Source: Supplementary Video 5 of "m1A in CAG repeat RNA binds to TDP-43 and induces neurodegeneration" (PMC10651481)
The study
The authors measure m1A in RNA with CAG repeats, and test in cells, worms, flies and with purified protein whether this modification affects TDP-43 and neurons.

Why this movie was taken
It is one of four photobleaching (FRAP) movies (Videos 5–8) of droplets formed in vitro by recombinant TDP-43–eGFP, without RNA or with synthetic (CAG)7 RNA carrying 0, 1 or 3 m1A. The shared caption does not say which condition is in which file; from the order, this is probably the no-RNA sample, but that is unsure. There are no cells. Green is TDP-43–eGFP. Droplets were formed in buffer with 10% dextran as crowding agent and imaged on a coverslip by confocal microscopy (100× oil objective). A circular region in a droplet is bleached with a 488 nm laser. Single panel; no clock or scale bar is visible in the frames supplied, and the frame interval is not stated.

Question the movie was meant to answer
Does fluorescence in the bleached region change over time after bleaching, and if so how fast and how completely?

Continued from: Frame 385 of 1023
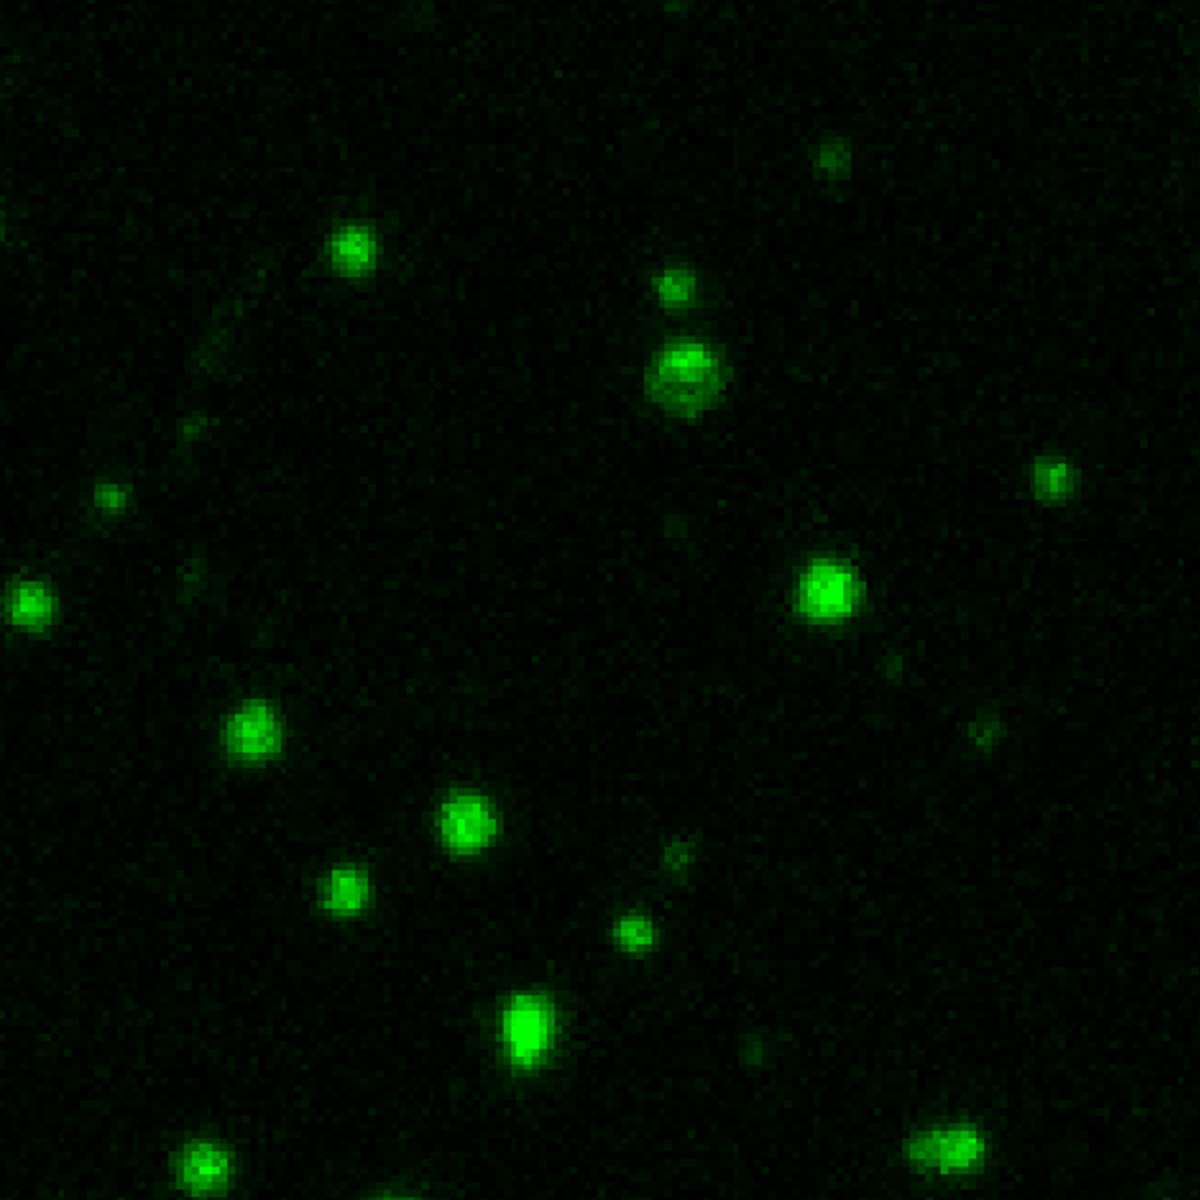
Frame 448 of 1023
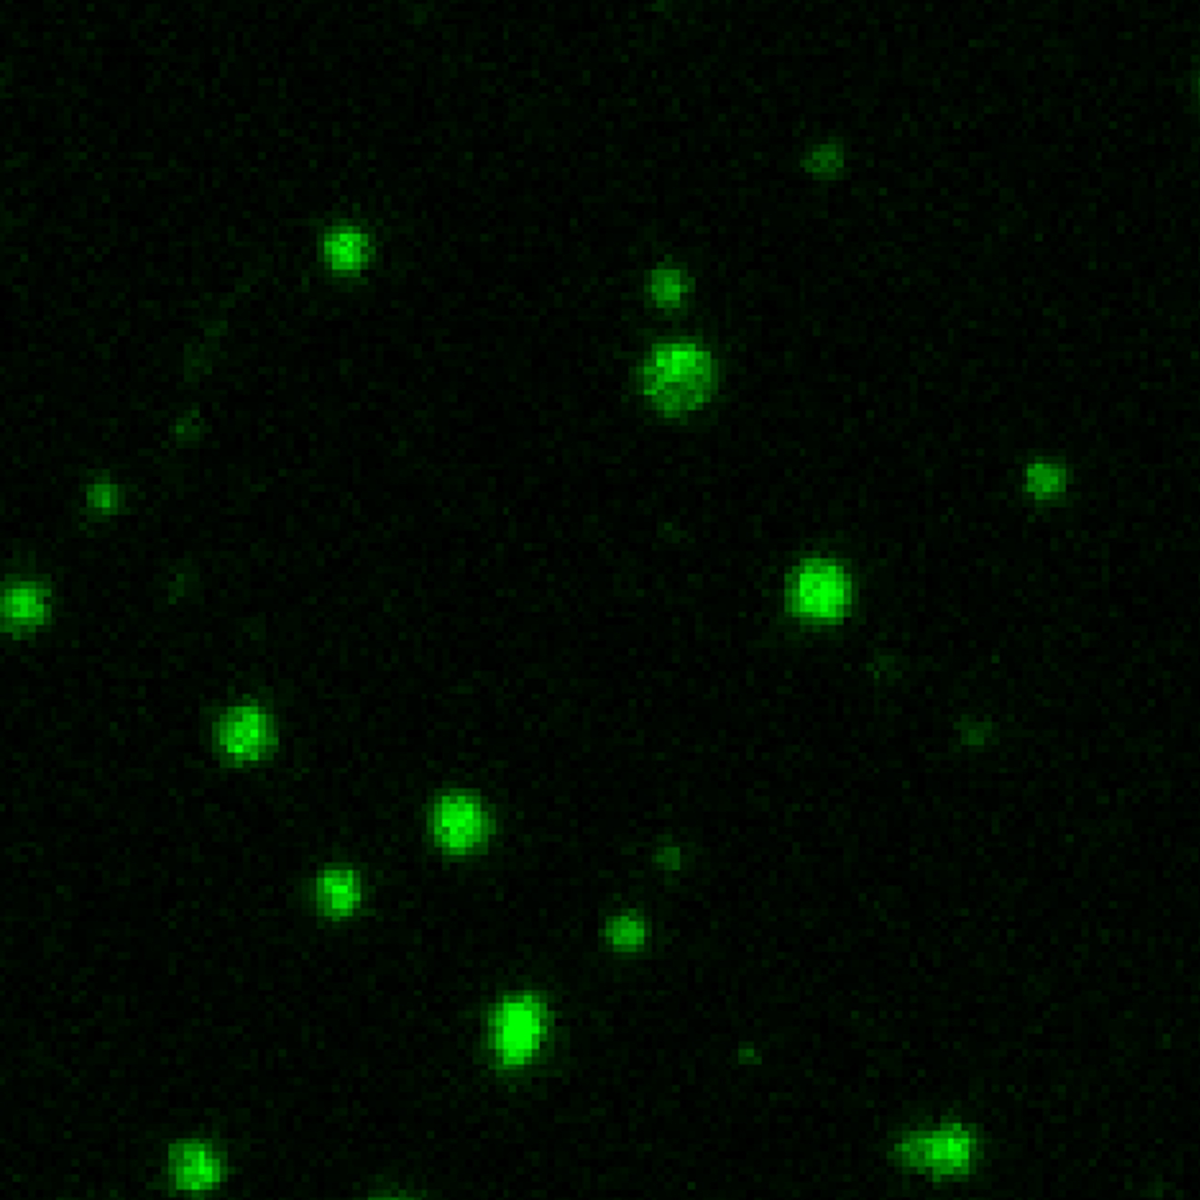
TDP-43 in the half-dim droplet now looks more mixed than in any earlier frame. The formerly dark side carries about a quarter more eGFP signal than at frame 385 and reaches about 0.55 of the cap's, so recovery has continued. The cap looks less prominent because its surroundings have filled, not because it has lost signal; its brightness is unchanged. Diffusion inside a closed dense phase should carry bleached protein into the cap and dim it. In half-bleach experiments on liquid condensates the unbleached half does dip, and the dip shrinks as exchange with the surroundings grows [PMC9758202]. Its absence here suggests that fluorescent protein also reaches the droplet from solution or from outside the focal plane, unless the cap was itself partly bleached. The droplet remains duller than the large unbleached ones, so mixing is incomplete.

The large unbleached droplets change little, though a few small ones look slightly dimmer, so focus may contribute. The elongated bodies still have not rounded.

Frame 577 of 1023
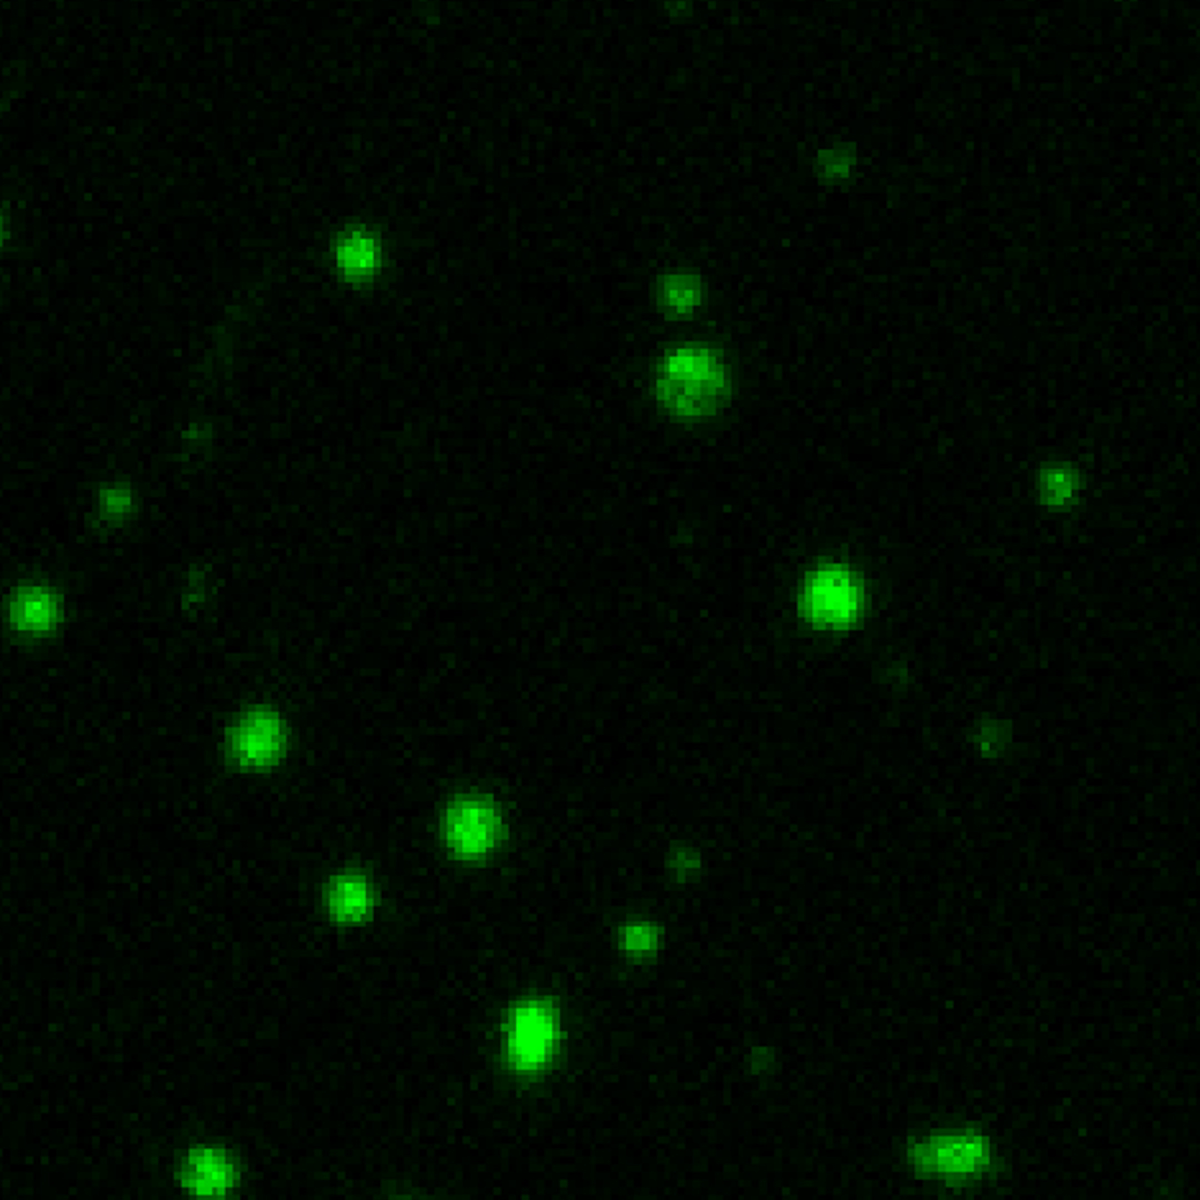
TDP-43 in the half-dim droplet has not mixed further over these 129 frames: recovery has paused. The dim side keeps what it had gained by frame 448, at about 0.55 of the cap's signal, and so stays brighter than at frame 385. Cap and whole-droplet signal are slightly lower than at frame 448, by roughly a tenth, which could be noise, a small focus change or some loss of fluorescent protein.

Unbleached protein is therefore either crossing very slowly or partly held in long-lived contacts; a gradient persisting inside one continuous dense phase argues against rapid liquid mixing. The large unbleached droplets stay bright, so general photobleaching is not masking a strong recovery.

The tapering elongated body keeps the same proportions, with its thin end as dim relative to the thick end as before. Neither elongated body has rounded, and the half-dim droplet's small neighbour remains separate.

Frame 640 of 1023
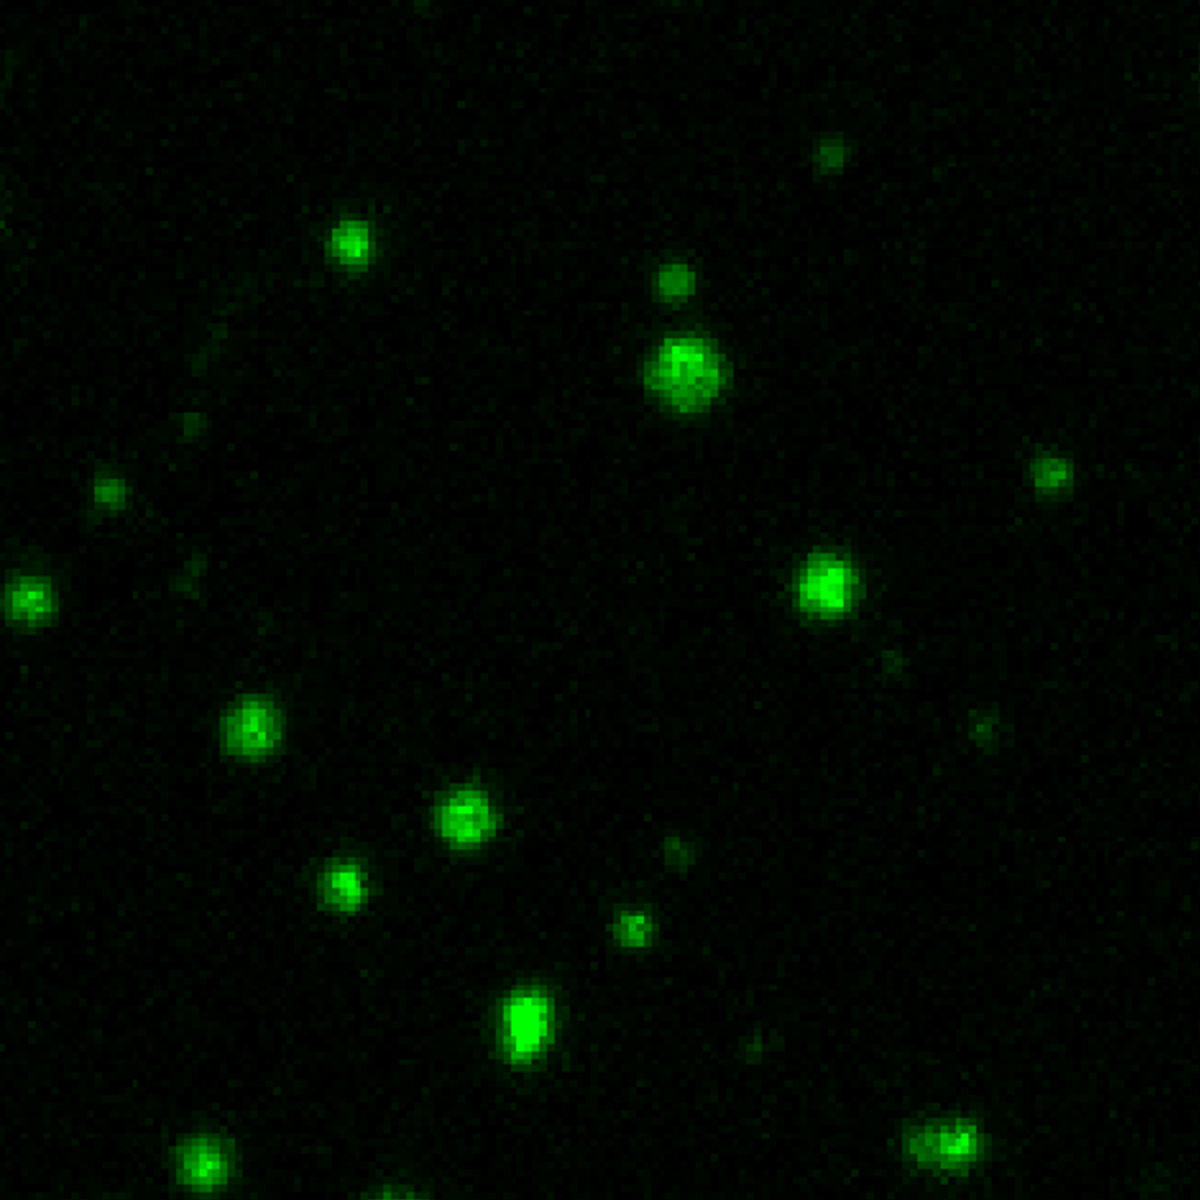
TDP-43 in the half-dim droplet makes its largest single gain so far. The dim side carries about half as much eGFP signal again as at frame 577, relative to the unbleached droplets, and the middle has filled too, so the droplet now holds about twice its starting signal. The cap is brighter as well and still outshines the opposite side by about one and a half times. Spread of unbleached protein from the cap through the dense phase would narrow this gap but would not brighten both sides; entry from solution or from out-of-focus parts of the droplet could. The droplet still looks duller than the brightest unbleached ones, as expected if the bleach cost it part of its fluorescent pool.

Focus is a serious alternative. Nearly all other droplets and the background dim together by roughly a tenth here, so focus, illumination or image scaling has changed, and the tallest droplet could brighten if the plane moved toward its middle. It has not visibly widened, however. The gain must persist to count as recovery.

No droplets fuse, and the elongated bodies keep their shapes.

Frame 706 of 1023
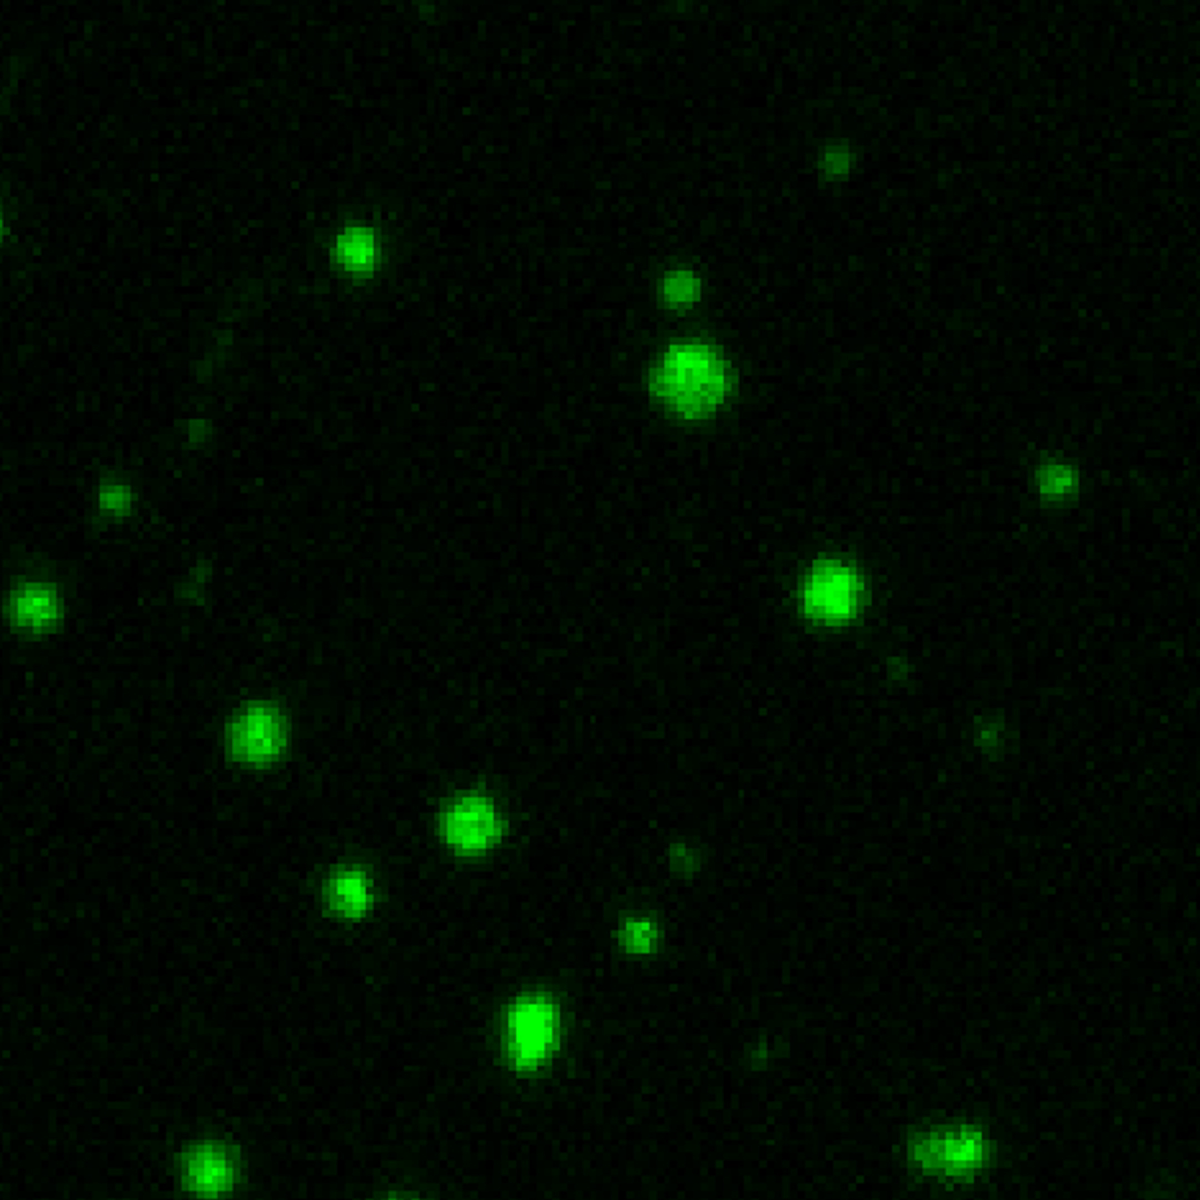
TDP-43 in the half-dim droplet has kept the gain seen at frame 640, which makes real recovery more likely. Its total eGFP signal stays at about twice the starting level relative to the unbleached droplets, and the dim side now reaches about three quarters of the cap's signal. The two sides have drawn a little closer without the droplet gaining more overall, as slow exchange inside the dense phase would allow. One part still carries less signal and the droplet remains duller than the brightest unbleached ones, so recovery looks substantial but incomplete.

The focal shift I raised at frame 640 now looks less convincing: the other droplets have brightened again, yet this one has not lost its gain. Because that brightening is shared, any further absolute rise here over these 66 frames cannot be credited to exchange. The supply remains unresolved, but the cap cannot be the only source, because it is itself brighter than at the start.

All droplets drift together, the small neighbour stays separate, and the elongated bodies have not rounded, so their shapes still offer no evidence of flow.

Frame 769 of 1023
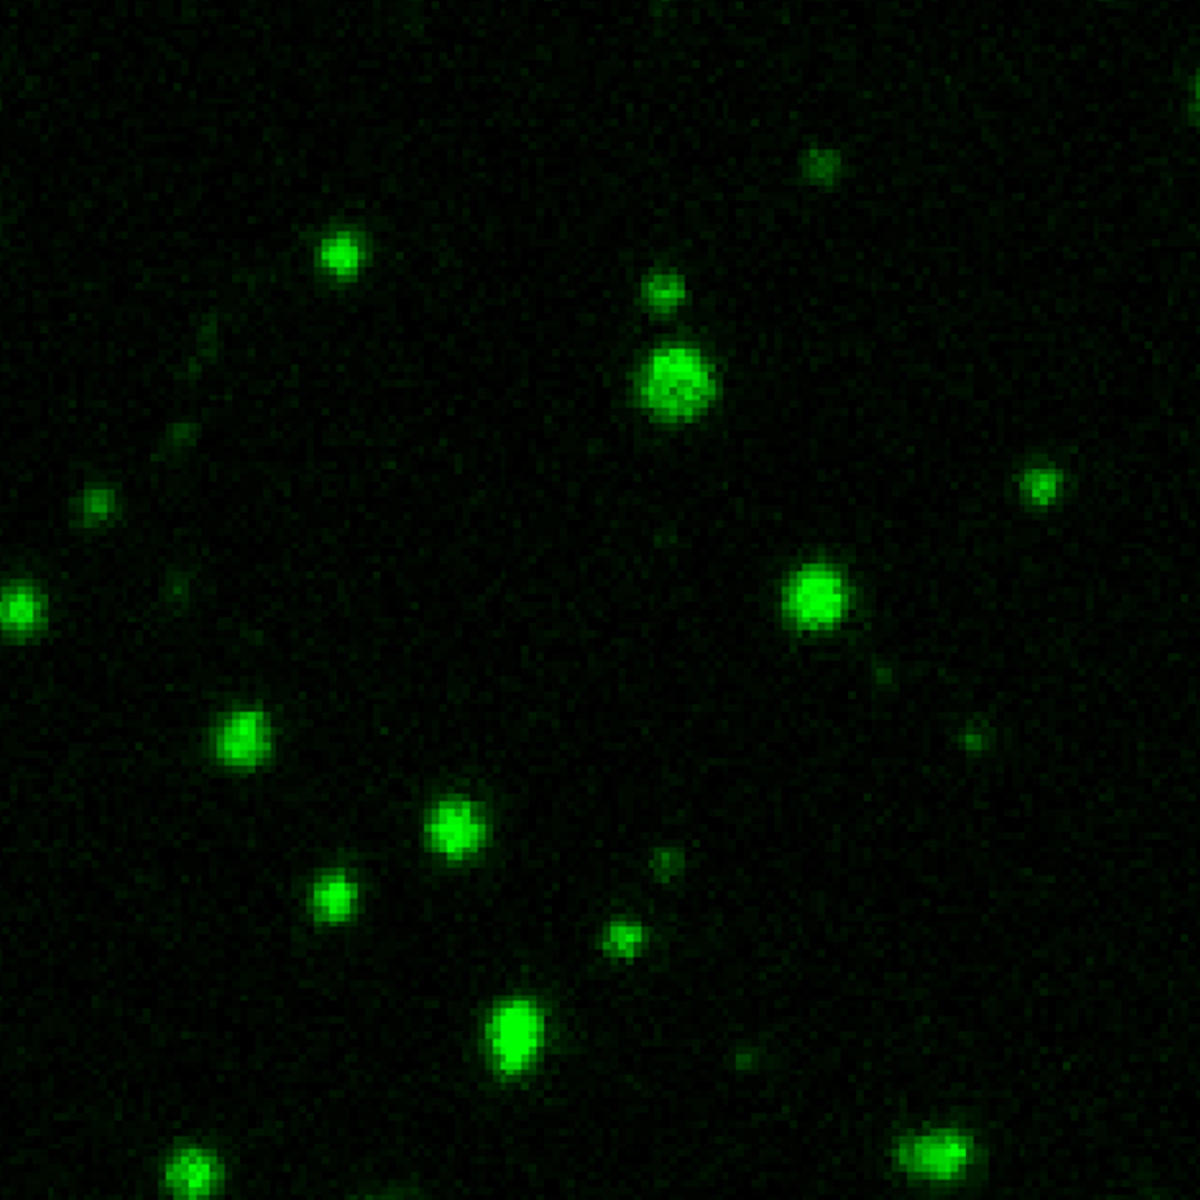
TDP-43 in the half-dim droplet shows no clear progress since frame 706. Its eGFP signal fills the round outline, and the more even distribution has now appeared in three successive exposures, which is hard to explain by noise. That supports real recovery of fluorescent protein, but the former cap side is still about 1.4 times brighter than the opposite side, so a gradient survives inside the dense phase.

The unbleached droplets, including the rounder elongated body, also look brighter, by several per cent. This shared rise is more likely focus or intensity fluctuation than protein uptake. The half-dim droplet has not gained more than they have: relative to them it stays near twice its starting signal, so its recovery has reached a plateau or paused. A slowly exchanging fraction or a fluorescent pool depleted by the bleach could each explain the remaining deficit.

The elongated bodies keep their proportions, and no droplets fuse.

